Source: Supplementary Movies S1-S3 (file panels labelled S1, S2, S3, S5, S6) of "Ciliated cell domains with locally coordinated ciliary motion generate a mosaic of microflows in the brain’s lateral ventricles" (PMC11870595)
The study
The authors examine multiciliated ependymal cells lining the lateral ventricles of the mouse brain, their polarity, cilia motion and the fluid flow over them, and test the role of neuronal nitric oxide synthase (nNOS) using a null knockout (KO).

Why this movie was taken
It is live imaging of freshly dissected, flattened ventricular wall explants. Red is a far-red dye used to see cilia; green is fluorescent beads added to the chamber to track flow. Five panels: top row, wild type (WT S1, S2, S3); bottom row, nNOS KO (S5, S6); the last position is blank. S1 is from the posterior dorsal corridor; other wild-type recordings were from more anterior and lateral areas. Originals were 3-4 s long at 65-120 frames per second, 20x or 40x; the exact rate per panel and the playback speed are not given. No clock or scale bar is visible.

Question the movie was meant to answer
How do cilia move, and along what paths do beads travel, in different areas of the wall with and without nNOS?

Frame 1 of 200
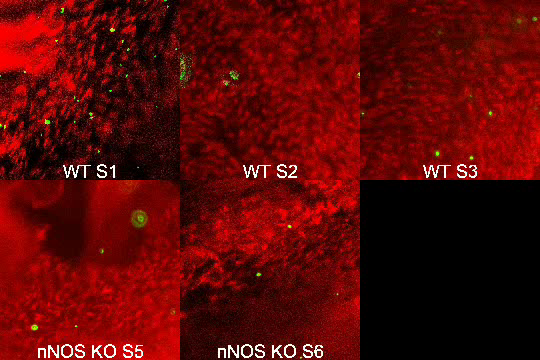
Multiciliated ependymal cells line the lateral ventricle, and each carries a tuft of motile cilia anchored by basal bodies at its apical surface. Dynein motors bend each cilium through an asymmetric stroke, so a tuft pushes cerebrospinal fluid mainly along its effective-stroke direction. From other work, planar polarity sets that direction: basal bodies share an orientation within a cell, neighbouring cells agree, and early flow helps refine the alignment. Steady transport therefore needs both beating and coordination across the sheet. nNOS makes nitric oxide, which in airway cilia can raise beat frequency through cGMP; whether its loss here alters beating, orientation or neither is what the experiment probes, with drifting beads reporting the local flow.

All five explants retain ciliated epithelium, since the cilia dye marks dense, short tufts. In WT S1, many tufts lean along a shared oblique axis, and in S3 they form roughly parallel streaks, suggesting local alignment; S2 is dense but harder to read. The knockouts still build cilia: S5 tufts look less uniformly oriented beside a dark, tuft-poor recess, and S6 tufts occupy an oblique band bordering a sparser area. Region and focus could explain these differences. Beads, most numerous in S1, sit at several depths, the ringed ones out of focus. One frame cannot show beating or flow.

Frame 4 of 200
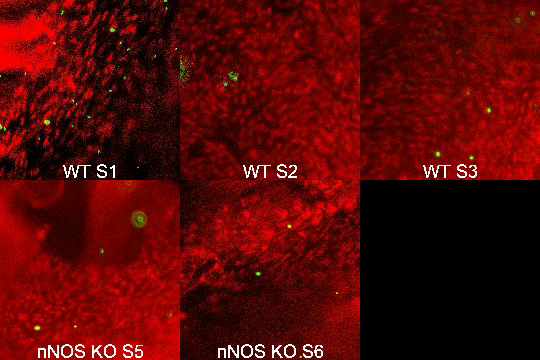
Wild-type ependymal cells are already moving fluid. In S1, several beads shift a short distance down the same oblique axis along which the tufts lean, so the local flow probably follows the cilia's shared beat plane. Neighbouring beads, including the large one among the tufts, stay put and are probably stuck to the surface. In S3, several free beads drift in broadly the same direction, roughly along the tuft rows with some sideways displacement, while two stay fixed. S2's beads barely move. Tufts in S1 and S2 change outline without the sheet moving, consistent with dynein-driven bending, though four frames cannot give a beat frequency.

In nNOS-null S5, a blurred bead at the edge of the ciliated field drifts inward, while the brightest bead, over the tufts, jerks sideways toward it. Four frames cannot tell whether the second movement is transport or rocking, so they do not establish opposed flow. S6's beads hardly move. Few beads, differing depth and region, and unknown frame rates mean this does not yet show a knockout effect.

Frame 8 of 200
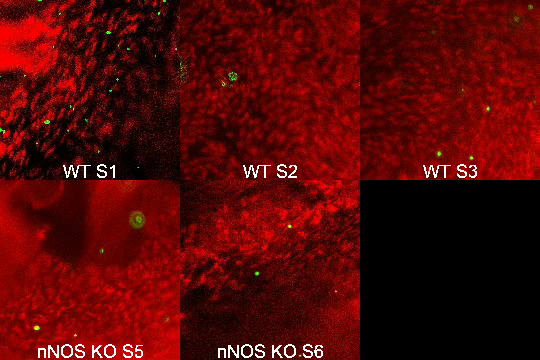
Wild-type cilia keep up directional transport. In S1, most free beads among the tufts continue obliquely along the tuft axis in small, similar steps, while a bead over the sparser margin travels more sideways, so the flow may turn where tufts thin out or bead depth changes. Other beads stay fixed close beside moving ones, supporting adhesion rather than absent flow. In S3, the drifting beads again share a direction; S2's remain nearly in place.

Without nNOS, the S5 epithelium still drives fluid: one bead over the tufts and another at the edge of the field drift steadily, broadly the same way, at about the pace of S1's beads on the display. The brightest bead shifts and then returns, as if loosely held and rocked by beating cilia. S5's tufts also change outline between frames, so dynein-driven bending probably persists. S6's beads barely creep, which could reflect adhesion, sparse cilia or weak flow.

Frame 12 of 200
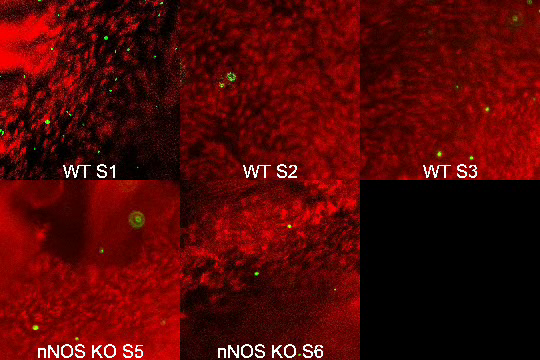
Wild-type ependyma in S1 behaves as a coordinated pump. At least six beads spread across the tuft field advance in parallel, obliquely along the tuft axis, with similar steps in each frame. Agreement over that distance implies that many cells share an effective-stroke direction, as expected of planar-polarised tufts. The steps show no visible pulsing, so the beads probably average the push of many cilia. Several neighbours remain fixed, which still fits adhesion.

In S3, the central bead moves across the field while a blurred one at the edge takes a steeper course, so the common direction I described earlier is only approximate; depth or local tuft orientation could explain this. In S2, two adjacent beads creep together, perhaps jointly tethered.

In nNOS-null S5, the brightest bead again shifts and partly returns. Two others keep drifting, but with opposite sideways components, which suggests less uniform local flow, though two beads are weak evidence. S6 shows only slow creep outside the dense band.

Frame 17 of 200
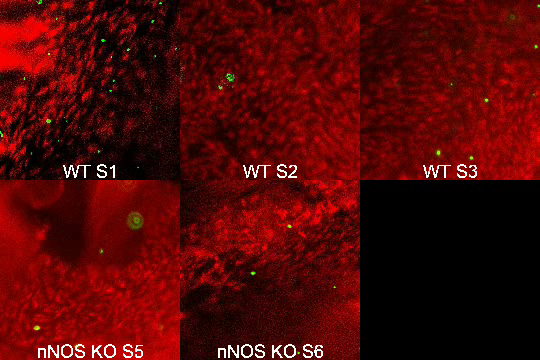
Without nNOS, S5's tufts probably still generate a beat cycle. The brightest bead swings sideways along the tuft surface for about three frames, then most of the way back over two, as expected if beating cilia rock a tethered bead. Its far turning point comes about nine frames after the previous one, so if these are native camera frames the rocking is roughly 7-13 cycles per second, a plausible ciliary rate, though only two cycles have been seen. Two free S5 beads drift toward the same side while blurring, probably changing depth. In S6, a bead at the tuft margin advances in small, even steps while one within the band stays fixed, so weak flow exists there too.

Wild-type S1 keeps its parallel oblique transport, and S2's adjacent beads only creep. In S3, an edge bead runs at about 60 degrees to the central one, while another entering at the edge takes an intermediate course. A bright bead that had been creeping suddenly slips upward and stops again, probably freed from one attachment and caught by another. Flow direction probably changes over short distances or with depth, so differing paths are not specific to nNOS loss.

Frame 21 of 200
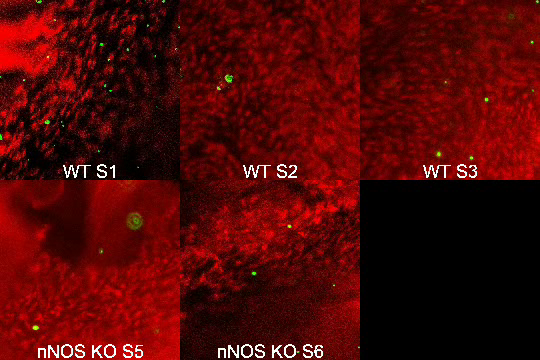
Wild-type S1 tufts still push fluid along their shared axis, but bead speed varies with position. One bead slides past a stationary neighbour, its steps shrinking as it leaves, and a loose pair next to the large, barely creeping bead advances together. The slowing could reflect contact with cilia, a change of depth or weaker local flow. In S3, the central bead keeps gliding along the tuft rows while two near the edge climb at steeper angles, so flow there still turns over short distances. S2's two beads shift by the same small amount, which fits joint tethering or shared slow drift.

In nNOS-null S5, the brightest bead completes its return, pauses for about a frame at the near end of its range and starts outward again. Coming back to the same place before reversing fits a bead held elastically and driven by a repeating stroke. S5's blurred bead drifts on, while S6's beads outside the band move only slightly. Thus beating and some transport probably persist without nNOS; whether flow is weaker remains unclear.

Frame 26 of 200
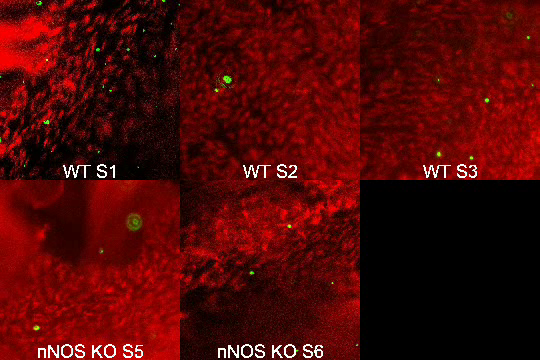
Without nNOS, S6's epithelium sustains slow but directional transport. Three beads, from the tuft margin into the sparser area, creep the same way by similar amounts while the bead within the ciliated band stays fixed, so this is not whole-explant drift. That agreement weakens my earlier suggestion that adhesion explains their slow movement and favours a weak shared flow. In S5, the brightest bead makes another sideways swing, out over three frames and back over two. Its turning point again comes about nine frames after the last, so rhythmic rocking by beating cilia is now more likely.

Wild-type S1 still carries several beads in parallel along the tuft axis, but the one that passed its stationary neighbour has almost stopped, probably by touching cilia. S3's central bead follows the tuft rows while edge beads climb more steeply, and S2's pair keeps creeping together. Differences in bead depth, region and magnification prevent comparing pumping strength between genotypes.

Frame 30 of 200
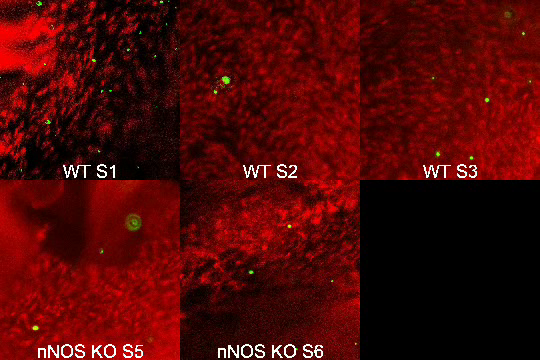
Wild-type S1 ependyma keeps a shared flow direction even though its beads travel at different speeds. The brightest free bead among the tufts advances along their axis at about twice the pace of its neighbours, while a dimmer bead nearer the bright, unresolved patch goes the same way less than half as far. A small bead approaches a fixed neighbour. Flow changing with distance from the cilia, together with brief cilia contact, could spread the speeds without any change in polarity.

In S3, the central bead follows the tuft rows with a slight tilt, and two edge beads again take steeper courses. S2's pair still creeps together.

In nNOS-null S5, the brightest bead finishes its return over about two frames, pauses at the near end of its range and begins to move out. It turns where it turned before, supporting rhythmic ciliary rocking of an elastically held bead. The faint S5 bead over the tufts drifts steadily, whereas S6's beads outside the band barely creep, in keeping with weak flow there.

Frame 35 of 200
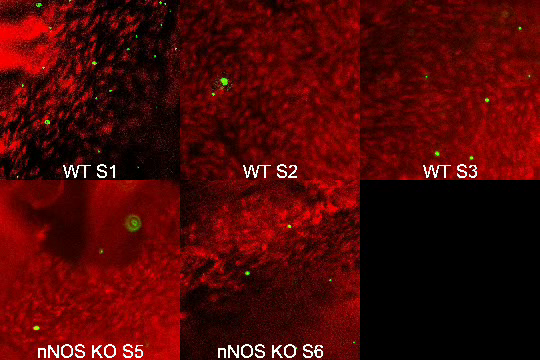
Without nNOS, S6's ciliated band probably powers the slow flow beside it. Over five frames the bead at the tuft margin advances in fairly even steps, about twice as far as two beads farther into the sparser area, while the bead within the band stays fixed. Drag from beating cilia should weaken with distance, although bead height could also explain the gradient. In S5, the brightest bead swings out over three frames and returns almost to its start over two. It turns about nine frames after its last far turn, so the repeated timing strengthens the case for periodic rocking.

Wild-type S1 shows how surface contact can mask transport: one bead of a close pair glides obliquely away while its partner stays put, and the bright bead among the tufts slows and nearly stops. Another bead near the edge speeds up along the shared direction. In S3, the central bead still follows the tuft rows and two edge beads climb steeply, so that divergence persists. S2's pair creeps on together.

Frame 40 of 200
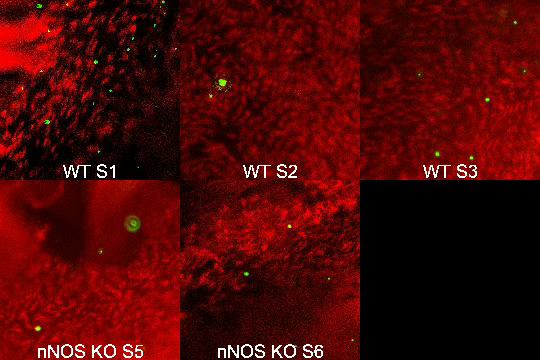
Without nNOS, S6's slow flow does not simply weaken with distance from the ciliated band. The two beads in the sparser area now creep at least as far as the one at the tuft margin, on slightly different courses, while the bead within the band stays fixed. This undercuts the distance gradient I proposed last time, which probably reflected bead height or tiny displacements. In S5, the brightest bead finishes its return, rests about three frames at the near end of its range and swings out again. The dwell at one end and quicker sweep away resemble a pause followed by a push, so rocking by rhythmic cilia remains the likely explanation.

In wild-type S3, the two edge beads follow almost parallel paths while the central bead keeps closer to the tuft rows, yet all three cover similar distances. The fluid therefore probably turns across this area without losing speed. S1's shared oblique transport persists, with one bead moving farther from its stationary partner and the stalled bright bead slipping slightly backward, as contact with cilia could cause. S2's pair still creeps together.

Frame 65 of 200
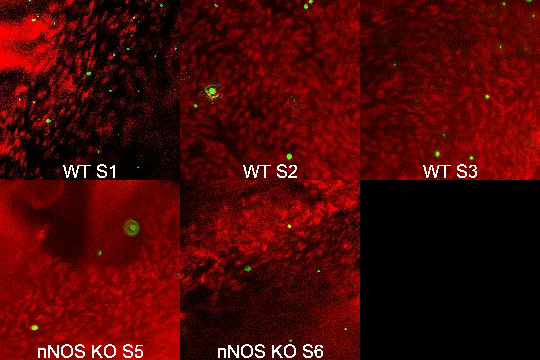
Cilia beat rhythmically in every explant. The dye signal over the tufts rises and falls about once per 9-10 frames in wild-type S2 and nNOS-null S5, and once per 13-15 in wild-type S1 and S3 and null S6; unknown frame rates prevent ranking them. S5's bright bead keeps swinging with a similar period.

S2's two creeping beads move farther apart, the smaller going farther, so my tethered-pair reading was wrong. Meanwhile a bead entering at the opposite margin runs nearly the other way and faster, so the flow has opposed headings within one field. Neighbouring tuft fields may beat in different directions.

In S1, beads beside the bright patch descend more steeply than those farther out, so the shared stream bends. The bright bead advances, then stalls for the last dozen frames, as contact with cilia could cause. S3 keeps its flatter central course and steeper edge courses.

In S6, the two beads over the sparser area move roughly in parallel, more than twice as far as the margin bead, which veers and defocuses, probably changing height. Their travel is comparable to S2's slow pair, so slow flow alone does not distinguish the knockout. S5's other beads barely drift.

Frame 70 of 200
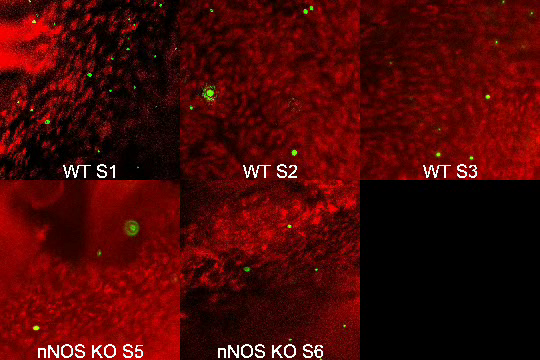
Wild-type S2 cilia drive a flow with several headings in a single field. The bead that entered at the far margin keeps gliding, nearly opposite to the slow pair, and a neighbouring margin bead runs roughly with that pair. Two adjacent beads at another edge travel inward on a third heading. Opposed headings that persist in small, even steps favour a steady, spatially organised current over a brief disturbance, though bead height is unknown. Differing beat directions among tuft fields could produce it.

In S1, one bead beside the bright patch descends steeply and faster than most free beads, but another beside the same patch goes about a third as far and one over it hardly moves. The stream is steeper there, not reliably stronger. S3 keeps its flatter and steeper courses, while three brighter beads scarcely move and are probably attached.

In nNOS-null S5, the brightest bead makes another swing, out over three frames and partly back over two, whereas the other two are almost still. S6's two beads in the sparser area now diverge, so the parallel motion I described was not lasting.

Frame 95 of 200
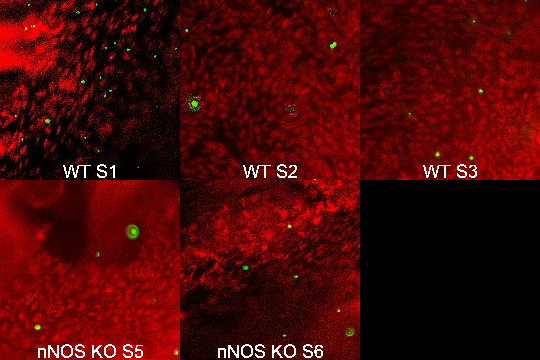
Wild-type S2 tufts move fluid outward toward both sides of the field. Beads on one side drift away from those on the other, including the adjacent two, which travel together and farthest. The bead that had been climbing from the lower margin turns over, moves outward and leaves downward. Such parting paths favour a fan over the recirculation I considered; fluid may be drawn toward the wall to replace what leaves, though bead height is unknown.

S1's stream bends: beads by the bright patch descend steeply, while those over sparser tufts, including one that passes a stationary neighbour, run much flatter. Local beat direction probably turns gradually between tufts. In S3, one bead I called attached creeps with its moving neighbours, while two stay fixed.

In nNOS-null S5, a blurred bead enters at the margin and crosses inward over the tufts without pausing, at about the apparent pace of S1's beads, so the knockout cilia sustain a real stream there while the brightest bead only rocks. In S6, a nearer and two farther beads, one newly entered, share a sideways drift but converge, and the band and margin beads barely move.

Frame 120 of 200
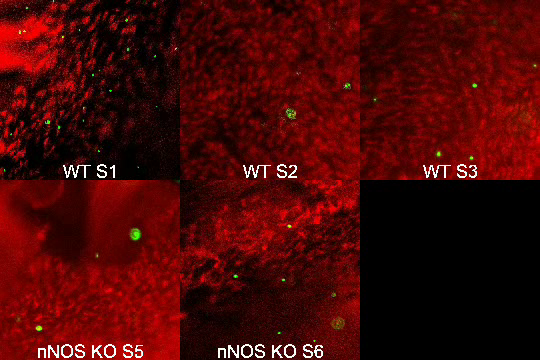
Without nNOS, S6 shows that adhesion can hide flow. The bead at the tuft margin stays put for the first half of this interval, then breaks away and speeds up, travelling along the edge of the ciliated band and soon outpacing the beads over the sparser area. Cilia contact or a sticky surface probably held it, or it changed height into faster fluid, so its earlier stillness did not mean an idle margin. One bead that had been approaching the band now runs nearly parallel to its edge, so the flow probably turns to follow the band. The other free beads keep their shared sideways drift on converging courses. S5's brightest bead still rocks in place without net travel.

Wild-type S1 carries many beads in parallel. The bright bead, long stalled, comes loose and speeds past the large stuck bead, while another over the sparser lower area runs flatter. The upper sparse-area beads descend steeply, so flow angle does not simply follow tuft density, as I implied. S2's parting flow persists: beads on opposite sides diverge steadily while the central one barely moves and sharpens, changing height. In S3, one bead glides along the tuft rows about four times as far as the creeping bead.

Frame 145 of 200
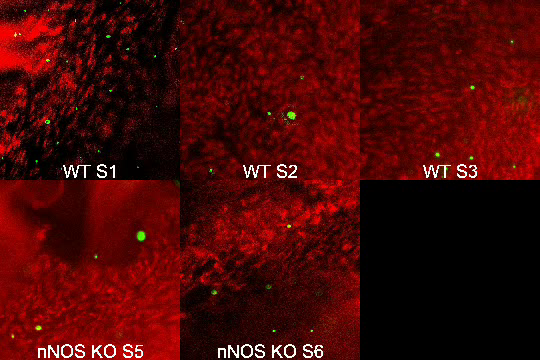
Wild-type S2 flow looks like two streams that meet and part sideways. Two beads, one of them newly entered, run up from the lower part of the field but veer to opposite sides, while beads higher up run down, again toward opposite sides, at least one of them leaving. Near the middle a bead hardly moves. Incoming flow from two opposite margins with outflow at both sides would explain this better than recirculation, and tuft fields beating toward each other could produce it, though bead height is unknown. In S1, successive beads repeat nearly parallel oblique paths with even steps past the same stuck neighbours, so the polarised tufts sustain a stable stream. S3's entering beads climb steadily while those near the surface barely creep.

Without nNOS, S6's freed margin bead speeds up again late on, outpacing beads over the sparser area, which still converge. S5's bright bead shows no net travel, yet one beside it drifts clearly along the tufted field and the large bead creeps. Local transport therefore persists without nNOS, though unevenly. S5's large bead shrinks from a ring to a sharp disc while tufts and still beads keep the same focus, so that bead itself is changing height.

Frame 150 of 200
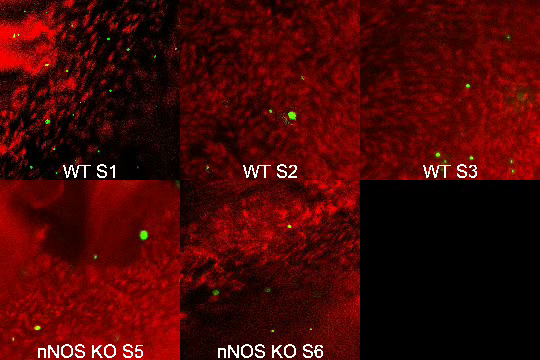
Wild-type S1 tufts hold a steady stream whose speed and angle vary across the wall. One bead among the tufts not far from the bright patch runs almost straight down in even steps and outpaces three beads among the sparser tufts, which keep the parallel oblique course. A neighbour closer to the patch covers less than half that distance, and a bead over the patch barely moves. Flow is therefore steeper on that side, but not simply stronger, with bead height or contact with cilia the likeliest causes of the spread.

In S3, the central bead glides along the tuft rows but nearly stalls, while one edge bead climbs steadily and two others arrive along a steeper route, so the turn in flow persists. S2's beads move little but still part.

In nNOS-null S5, the bright bead finishes a return over three frames and starts outward again over two, the same cycle as before, so ciliary rocking appears sustained without nNOS. The large bead pauses, then steps sideways. In S6, one bead just outside the band moves away from it, while the others barely creep.

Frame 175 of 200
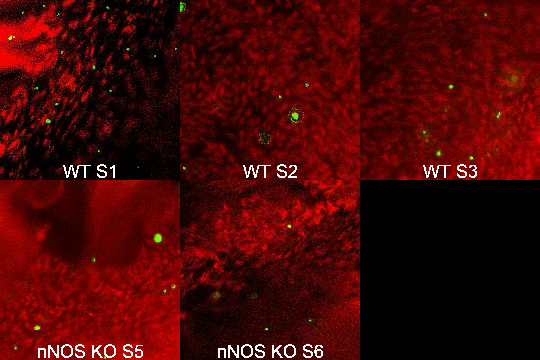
Without nNOS, the S5 ependyma still drives clear transport, with different headings at different places. The large bead beside the tuft-poor recess pauses, then travels steadily outward, while two beads newly arrived at that same margin move inward over the tufts, one of them faster than S1's beads appear to. Differently oriented tufts, beads at different heights or fluid turning around the recess could explain this. Wild-type S2 also has opposed headings: one small bead climbs and another descends, approaching each other while both drift toward the same side. This fits streams meeting and leaving sideways, so opposed paths are not specific to nNOS loss. S2's ringed beads are changing height, so vertical flow or shear may also contribute.

In wild-type S1, beads near the bright patch and among the upper tufts descend steeply, while one that passes beside the large stuck bead runs flatter at similar speed, so the stream bends along its course. In S3, a bead from the lower edge climbs about three times as far as the central bead glides.

In nNOS-null S6, the band and margin beads barely move, but one just outside drifts as far as S3's central bead.

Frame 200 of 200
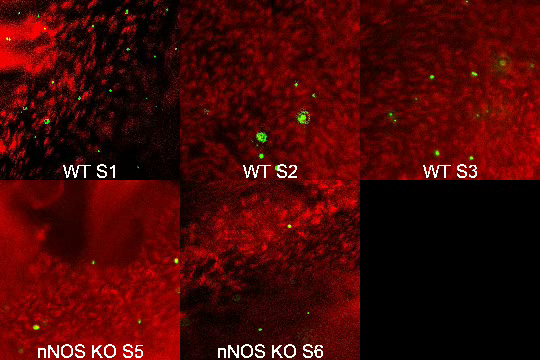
Both genotypes end the recording with active transport. In wild-type S1, one bead passes close over the large stuck bead along the tuft axis, so the polarised stream continues at that height while surface contact can hold a neighbour. Another bead near the bright patch accelerates, then stalls and blurs, probably touching cilia or changing depth. S2's small beads, one climbing and one descending, draw level and pass while both drift to the same side, and two new beads enter upward, as expected if two streams meet and leave sideways. S3's edge bead travels about twice as far as the central one.

Without nNOS, one S5 bead keeps crossing inward over the tufts, but its companion stays at the margin and fades. The large bead stops moving outward and turns down the margin, toward where that inward stream begins, so its opposed path was probably part of one turning flow. In S6, the margin bead lingers, then speeds away along the band's edge, while the band bead stays fixed.

The fastest knockout beads cover at least the apparent distance of S1's. nNOS is therefore not essential for transport, but unknown scales and frame rates leave subtler effects unresolved.

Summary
Dynein-driven cilia beat rhythmically in tufts on ependymal cells, and their combined strokes move fluid along the ventricular wall. The tuft signal cycles throughout in all five explants: about every 9-10 frames in wild-type S2 and nNOS-null S5, and 13-15 in wild-type S1, S3 and null S6. In S1, tufts share an oblique lean and beads run along it from frame 1 to 200, beside neighbours that stay stuck, so many cells probably share a beat direction. The stream is steeper toward the bright patch and flatter over the sparser tufts (frames 65-150), without being reliably faster. S3's beads follow smooth arcs, climbing at one side and flattening across the tuft rows. S2's beads come in from two opposite margins and part sideways (frames 65-200), with little motion near the middle.

Both nNOS-null explants keep beating cilia and move beads. In S5, a loosely held bead rocks about every 8.5 frames throughout, while free beads cross inward over the tufts (frames 1-41, 64-104, 160-200) and the large bead by the recess follows a turning path. S6 is slower, but its beads turn to run along the ciliated band, and its margin bead breaks away around frame 112 and speeds off again near 180. The movie shows sustained beating and local transport in both genotypes, without an obvious change over its short duration.

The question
The movie answers this largely for paths and partly for cilia. Bead paths are orderly and oblique in S1, smoothly curving in S3, and meeting and parting in S2. Without nNOS, S5's free beads mostly run inward over the tufts, with a turn beside the recess, and S6's converge toward and then follow the band. Cilia motion is visible as periodic brightening of the tufts in every panel and as the rocking S5 bead. nNOS is therefore not required for beating or local transport. The knockout beat periods fall within the wild-type range in frames, but reduced frequency, speed or alignment cannot be judged, because regions, magnifications and frame rates are unmatched, bead depth varies, and only two knockout explants appear. In mouse trachea, loss of nNOS does impair beat frequency, polarity and flow [PMC8008965], so a subtler ependymal defect remains possible.

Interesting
First, the tethered S5 bead swings out and back every 8.5 frames, for more than 20 cycles, close to the rhythm of the tufts around it. At 65-120 native frames per second this would be roughly 8-14 Hz, which would span the 11.4 Hz baseline reported in mouse ependyma [PMC2791093]. I am confident of the rhythm but not the rate. Frequency analysis of tufts at known rates in both genotypes would test it.

Second, S2's beads behave as if two wild-type streams meet and leave sideways. Tuft fields beating toward each other could do this; in the third ventricle, directly opposing flows lie over cilia that beat in opposite directions [PMC7017332]. Fluid layers shearing past each other are the alternative. The pattern is clear, the cause uncertain. Depth-resolved bead tracking, followed by basal-foot staining of the same cells, would separate these.

Third, bead speed alone is a poor gauge of pumping. S1's bright bead stalls for about 40 frames before speeding off, and S6's margin bead is held for over 50 before breaking away. Brief adhesion to cilia or surface is the likely cause, a change of height the alternative. Excluding held intervals and comparing beads at known heights in both genotypes would test it.

